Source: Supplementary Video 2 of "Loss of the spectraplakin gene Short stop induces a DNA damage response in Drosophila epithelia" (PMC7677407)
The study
The authors reduce Shot, a large protein that crosslinks actin and microtubules, in Drosophila wing discs and in cultured S2 cells, and examine how tissue and dividing cells respond. In S2 cells they time individual divisions by live imaging, with and without RNAi against chosen genes.

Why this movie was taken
It is the shot RNAi example, to be compared with an untreated control cell and a cell treated with RNAi against both shot and gadd45. The S2 cells stably express GFP:CID (green, marks centromeres) and mCherry:alpha-tubulin (red, marks microtubules and the spindle). Single panel, widefield epifluorescence, three z-positions per time point, one time point every 30 s or 1 min (which one is not stated for this movie). Filming begins just before nuclear envelope breakdown (NEBD). The printed clock is relative to NEBD, apparently in h:min:s; the first frame shows no clock. No scale is given.

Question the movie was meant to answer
How do the centromeres and spindle behave over time after NEBD in a cell treated with shot RNAi, and how does the division progress?

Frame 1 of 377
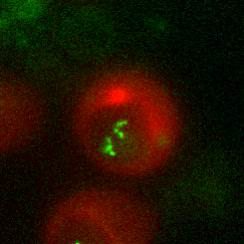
This S2 cell is in late prophase, its nucleus still closed to the cytoplasm. mCherry:alpha-tubulin fills the rounded cell but is largely kept out of the nucleus, and GFP:CID marks the centromeres inside it as two irregular groups of partly merged spots, too close together to count as individual chromosomes. Tubulin is concentrated in one compact focus against the nucleus, most likely a centrosomal aster already nucleating microtubules. A broader, fainter enrichment along another side of the nucleus could be a second aster out of focus or simply thicker cytoplasm.

In a normal division, envelope breakdown gives microtubules access to the kinetochores built on CID chromatin. Asters and chromosome-nucleated microtubules then form a bipolar spindle, chromosomes align, and the spindle assembly checkpoint holds back anaphase until kinetochores are properly attached. Time from NEBD to centromere separation therefore reports how readily attachment is achieved.

Shot links actin to microtubules, so depleting it could disturb centrosome positioning, spindle assembly or spindle anchoring to the cortex. The comparison with shot plus gadd45 RNAi asks whether Gadd45, a stress-response protein, contributes to any defect. Nothing here is yet identifiably abnormal: one clear focus before NEBD does not establish a monopolar spindle.

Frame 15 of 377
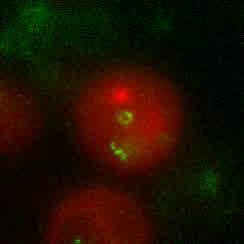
The cell is breaking down its nuclear envelope. The nucleus excluded mCherry:alpha-tubulin for most of this interval, began to fill late, and now holds nearly as much tubulin as the surrounding cytoplasm, while the cell below still has a darker nucleus. Known biology suggests mitotic kinases are disassembling the pores and lamina, letting soluble tubulin in before microtubules capture kinetochores. This entry is mostly diffuse; no spindle fibres are resolved.

Even before tubulin entered, the GFP:CID group nearer the aster loosened into separate spots and rearranged, now lying in a small ring, while the other group stayed apart on the far side. Chromosome condensation and nuclear movement probably explain the early shifts; the ring could be an early arrangement near the aster or just a projection of scattered centromeres.

The single tubulin focus persists, smaller and dimmer, though focus may contribute. The broad enrichment has not resolved into a second pole, so bipolarity remains undetermined.

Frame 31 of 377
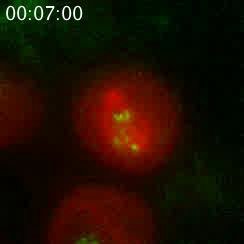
The cell has entered prometaphase and is building a spindle around its chromosomes. Its clock advances 30 s per frame, placing NEBD one minute after the previous note. Within a minute or two of NEBD, the broad mCherry:alpha-tubulin enrichment at the side contracts into a compact second focus and moves inward between the two centromere groups, which makes simple thick cytoplasm unlikely. By about three minutes tubulin gathers around the centromeres and then dims toward the cell edge, consistent with soluble tubulin polymerising into microtubules. The two foci then blend into this mass, and the side one now lies beside the far centromeres. It is probably the second centrosome, although microtubules nucleated near chromosomes could also converge there.

The GFP:CID ring quickly opened into a short row that has stayed near the original focus. The far group split in two and moved inward only in the last minute or two, probably as microtubules captured its kinetochores. The centromeres have not formed a metaphase plate. Seven minutes after NEBD this is still ordinary prometaphase, with no clear shot RNAi defect.

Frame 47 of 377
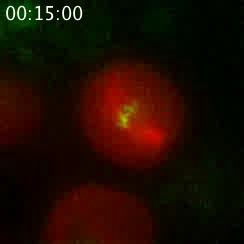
The cell has organised a bipolar spindle and is bringing its chromosomes toward the spindle middle, in late prometaphase. The original mCherry:alpha-tubulin focus lengthens into a wedge tapering away from the chromosomes, while the side enrichment moves outward and, in the last two minutes or so, sharpens into a bright mass on the opposite side. This supports the second-pole reading and argues against a monopolar spindle. The first pole dims at the same moment, probably because the focal plane shifts across a tilted spindle, since the neighbour's centromeres fade too.

The two GFP:CID groups break up and mingle into a loose ring between the poles by about 12 minutes. Kinetochore microtubules and motors probably drive this congression. The ring then becomes a short, uneven band across the pole axis between about 13 and 14 minutes. That change coincides with the focal shift, so part of it may be centromeres leaving the plane in view, and a true plate is not established. Sister centromeres cannot be resolved, so correct attachment is unproven. The untreated companion cell has not separated its centromeres at this time either, so 15 minutes shows no delay.

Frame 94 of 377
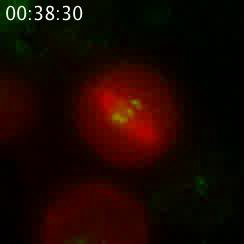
The cell holds a bipolar spindle without entering anaphase, and one chromosome appears to leave the spindle middle for a pole. Both mCherry:alpha-tubulin poles are visible by 19 minutes, confirming bipolarity. They then take turns looking sharp, often from one frame to the next, and the neighbour's centromeres tend to sharpen with the first pole, so a shifting focal plane across a tilted spindle explains much of this.

The short GFP:CID band becomes a wider row of separate clumps at about 19 minutes, just as the first pole comes into focus, and looks short again when the second pole sharpens at about 25 minutes. The row widens mostly across the pole axis, so the chromosomes probably did not scatter; a different depth shows more of them. A small GFP:CID spot, however, separates from the row's edge facing the first pole at about 27 minutes and lies at that pole by 30 to 31 minutes, at times as a close pair like sister centromeres. It is there again at 33 to 36.5 minutes and is lost only when that pole blurs.

A chromosome attached to one pole, or unattached, would keep the checkpoint active. The untreated companion cell separates its centromeres about 31 minutes after NEBD, so at 38.5 minutes this cell is only modestly late.

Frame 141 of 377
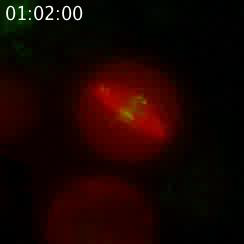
The cell is still held before anaphase at 62 minutes, most likely because at least one chromosome lacks proper attachment and keeps the spindle assembly checkpoint active. Most GFP:CID signal stays midway between the poles as an uneven row. Its two clumps lie apart across the pole axis, not along it, so sister chromatids have not separated.

The small GFP:CID spot is still at the first pole, seen at about 40, at 47 to 50 and again at 61 to 62 minutes. It drops out when that pole is blurred and does not travel back to the row, so it is probably the same uncongressed chromosome throughout.

The mCherry:alpha-tubulin spindle remains bipolar and ends somewhat longer, with narrower poles nearer the cell edge. Motor-driven sliding and microtubule growth could lengthen it, though tilt and focus affect its apparent length. The untreated companion cell separated its centromeres about 31 minutes after NEBD, so this cell has now taken at least twice as long. One cell of each kind makes a delay clear here, but does not yet assign it to Shot loss.

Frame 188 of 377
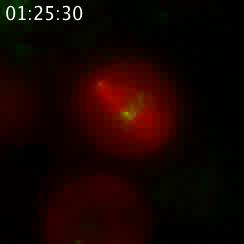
The cell remains arrested with a bipolar spindle and unseparated centromeres 85.5 minutes after NEBD. The GFP:CID clumps fill in to a more continuous band across the pole axis by about 66 minutes, and the band stays there without splitting toward the poles. Most chromosomes are therefore probably held under balanced pull from both sides, while the checkpoint still blocks anaphase.

The likeliest source of that signal is the small GFP:CID spot, visible at the tip of the first pole until about 64 minutes and again from 74 minutes onward. A chromosome stuck there, attached to one pole or unattached, would suffice. The spot shows when this pole is sharp, but tubulin bleed-through is an unlikely explanation: the second pole has no such spot when equally sharp, and the first pole had none in early prometaphase, when its tubulin was brighter. A centrosomal signal confined to one pole is harder to exclude.

The two mCherry:alpha-tubulin poles sharpen and blur in turn. A tilted spindle viewed through a drifting focal plane would do this, so it is not evidence that the spindle rocks. The earlier lengthening does not continue, so it was not the start of anaphase.

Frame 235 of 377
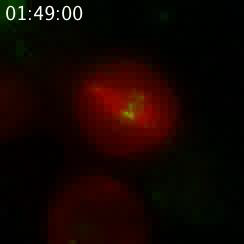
The cell is still arrested before anaphase at 109 minutes, so whatever keeps the checkpoint on has not been resolved, although the spindle stays bipolar. The GFP:CID band remains across the pole axis, and neither half moves toward a pole. At about 97 and 105 minutes it looks like a loose cluster of separate spots, then appears more compact again. Kinetochores oscillating under opposing pulls could do this, but these are also the moments when the second mCherry:alpha-tubulin pole is sharp and the first is not, so a changed focal view is the simpler explanation. Sister pairs still cannot be assigned.

The GFP:CID spot stays at the first pole. It is clear until about 94 minutes, disappears while that pole is out of focus, and is back at about 99, 102 and 108 minutes as the pole sharpens, no weaker relative to the band than before. No spot is seen travelling to the band, so the chromosome has probably not been rescued and remains a good candidate for the checkpoint source. How Shot loss would leave it there remains open.

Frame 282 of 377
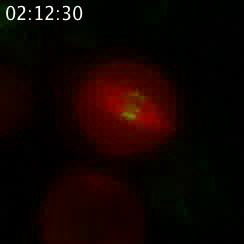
The cell remains in mitotic arrest at 132.5 minutes, with a bipolar spindle, a rounded outline and no cleavage furrow. The GFP:CID band stays across the pole axis, and no set of centromeres moves toward a pole. Sister cohesion therefore appears largely intact, although in human cells a long metaphase arrest can let sisters come apart and chromosomes scatter (PMC3149067).

When the band resolves best, at about 121 and 124.5 minutes, two bright GFP:CID spots at one end sit side by side roughly along the pole axis. They could be sister centromeres pulled toward opposite poles, hinting that at least one chromosome is bioriented, but two overlapping chromosomes would look the same.

The GFP:CID spot is still at the tip of the first mCherry:alpha-tubulin pole, distinct at 116 to 120 and 123 to 124 minutes whenever that pole is sharp. A chromosome held at one pole therefore remains the best visible candidate for the checkpoint source, while an attachment error hidden within the band could add to it. Phototoxicity could also prolong the arrest, since this cell has been imaged far longer than the companion cells that divided.

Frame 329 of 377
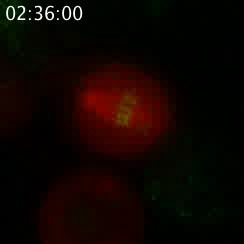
The cell is still arrested before anaphase at 156 minutes, but its chromosomes now appear as a more orderly, metaphase-like plate. The GFP:CID band goes from a loose cluster, brightest at one end, to a straighter and more even band across the pole axis. At about 152 minutes, with mCherry:alpha-tubulin visible on both sides, some spots lie in two short columns facing opposite poles. Bioriented sister centromeres under tension would look like this, strengthening the earlier hint, but pairs still cannot be traced, and the columns do not move apart. A changed focal view may also contribute to the tidier look. The spindle axis keeps turning slowly and now lies about 25 degrees from its direction at half an hour; whether the spindle turns inside the cell or the whole round cell turns cannot be told.

The spot at the tip of the first pole is clear at 138 to 143 minutes and again near 151, though not distinct at 156. A chromosome stuck there therefore remains likely. If most others are bioriented, this one faulty attachment could be enough to sustain the checkpoint. A direct block to anaphase onset is the alternative, and these markers cannot separate the two.

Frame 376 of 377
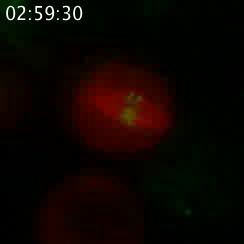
The cell is still arrested before anaphase when the recording ends, almost three hours after NEBD. Its persistent mCherry:alpha-tubulin spindle and round, unfurrowed outline suggest that cyclin B-Cdk1 remains active, so it has neither divided nor slipped out of mitosis. From about 161 minutes both poles are in view together, with GFP:CID still midway between them.

As this view appears, the even band becomes a compact bright clump and a looser group of small spots. These lie across the pole axis, so this is not anaphase, and the change coincides with the shift in focus, so it need not mean that the plate fell apart. At about 166 to 170 minutes the looser group again resolves into two short columns facing opposite poles, as bioriented sisters would, without moving apart.

The GFP:CID spot is still at the first pole at 158 to 159 minutes. It is not seen afterwards, but that pole is never as sharp again, so its fate is unknown.

Spindle assembly therefore succeeded, but anaphase onset failed during filming. The arrest fits a severe delay after shot RNAi, against about 31 minutes in the untreated companion cell and about 39 in the shot plus gadd45 cell; more cells are needed to establish causation.

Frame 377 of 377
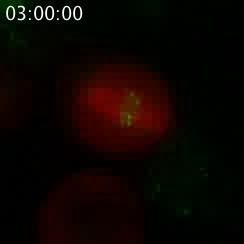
The cell ends the recording as it was 30 seconds earlier, arrested before anaphase three hours after NEBD. The mCherry:alpha-tubulin spindle keeps both poles, the cell is round with no furrow, and no GFP:CID moves toward either pole.

The centromeres now read as one uneven band across the pole axis instead of a clump and a looser group. The same more even view appeared briefly at about 172 to 173 minutes and then reverted, so a change of focus or image compression is a likelier cause than chromosome movement. Two GFP:CID spots at one end lie side by side along the pole axis, as bioriented sisters would, but one frame cannot establish a pair.

The movie thus gives a minimum, not a duration: NEBD to anaphase takes more than 180 minutes in this cell, and whether it later divides, slips out of mitosis or dies is unknown.

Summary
A dividing cell rebuilds its microtubules into a bipolar spindle, captures kinetochores on CID chromatin, and normally delays anaphase through the spindle assembly checkpoint until attachments are sound. This shot RNAi cell completed the first steps but not the last. Before NEBD it had one clear mCherry:alpha-tubulin focus and two GFP:CID groups. Tubulin entered the nucleus in the last two to three minutes before NEBD, a second focus condensed within two minutes after it, and tubulin gathered near the centromeres by about three minutes. Both poles were visible by 19 minutes, with most centromeres between them. At about 27 to 31 minutes one small GFP:CID spot left the row for the first pole, and it was seen there repeatedly until 159 minutes. The remaining band stayed across the pole axis, never split toward the poles, and no furrow formed by 180 minutes. Persistent checkpoint signalling from a polar chromosome or other faulty attachments is the likeliest cause, but a direct block to anaphase onset, or imaging damage, remains possible.

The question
The movie answers it clearly for this cell's behaviour, partly for timing, and not for cause. The spindle becomes bipolar and persists, while most centromeres gather between the poles without anaphase (frames 47, 188, 282 and 377). Division stalls in a prometaphase- or metaphase-like state, so NEBD to anaphase exceeds 180 minutes; the true duration and the cell's fate are unknown, since the telophase mentioned in the caption is not reached. In the companion recordings the untreated cell separates its centromeres about 31 minutes after NEBD and the shot plus gadd45 cell about 39 minutes. This cell is therefore delayed at least almost sixfold relative to the control, and the double-RNAi cell suggests that Gadd45 contributes. In flies, raised D-GADD45 lowers cell division, and in mammals it can cause G2/M arrest (PMC6562583). With one cell per condition, attribution still needs the population timing.

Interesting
First, the GFP:CID spot stays at one pole for about two hours, visible when that pole is in focus and never seen at the other. Its departure from the row, its occasional paired look and its absence from the same pole when tubulin was brighter favour a chromosome stuck there and feeding the checkpoint. Confidence is moderate; a one-sided centrosomal signal is the main alternative. Label DNA, Mad2 and a centrosome marker in full z-stacks, and co-deplete Mad2: anaphase onset would indicate checkpoint dependence.

Second, at about 152 and 166 to 170 minutes part of the band resolves into two short columns facing opposite poles. Most other chromosomes may thus be bioriented, so a single faulty one could hold the cell. Confidence is low to moderate, because sisters cannot be traced and the band's shape changes with focus. Measure inter-kinetochore distance and cold-stable fibres.

Third, the spindle axis turns slowly by about 25 degrees between half an hour and 155 minutes, which weak cortical anchoring after Shot loss might allow. Confidence is low, because the whole cell may turn and the alternating sharpness of the poles largely follows focus. Track both poles and the cell surface in 3D in control and RNAi cells, then test rescue with Shot lacking actin or microtubule binding.

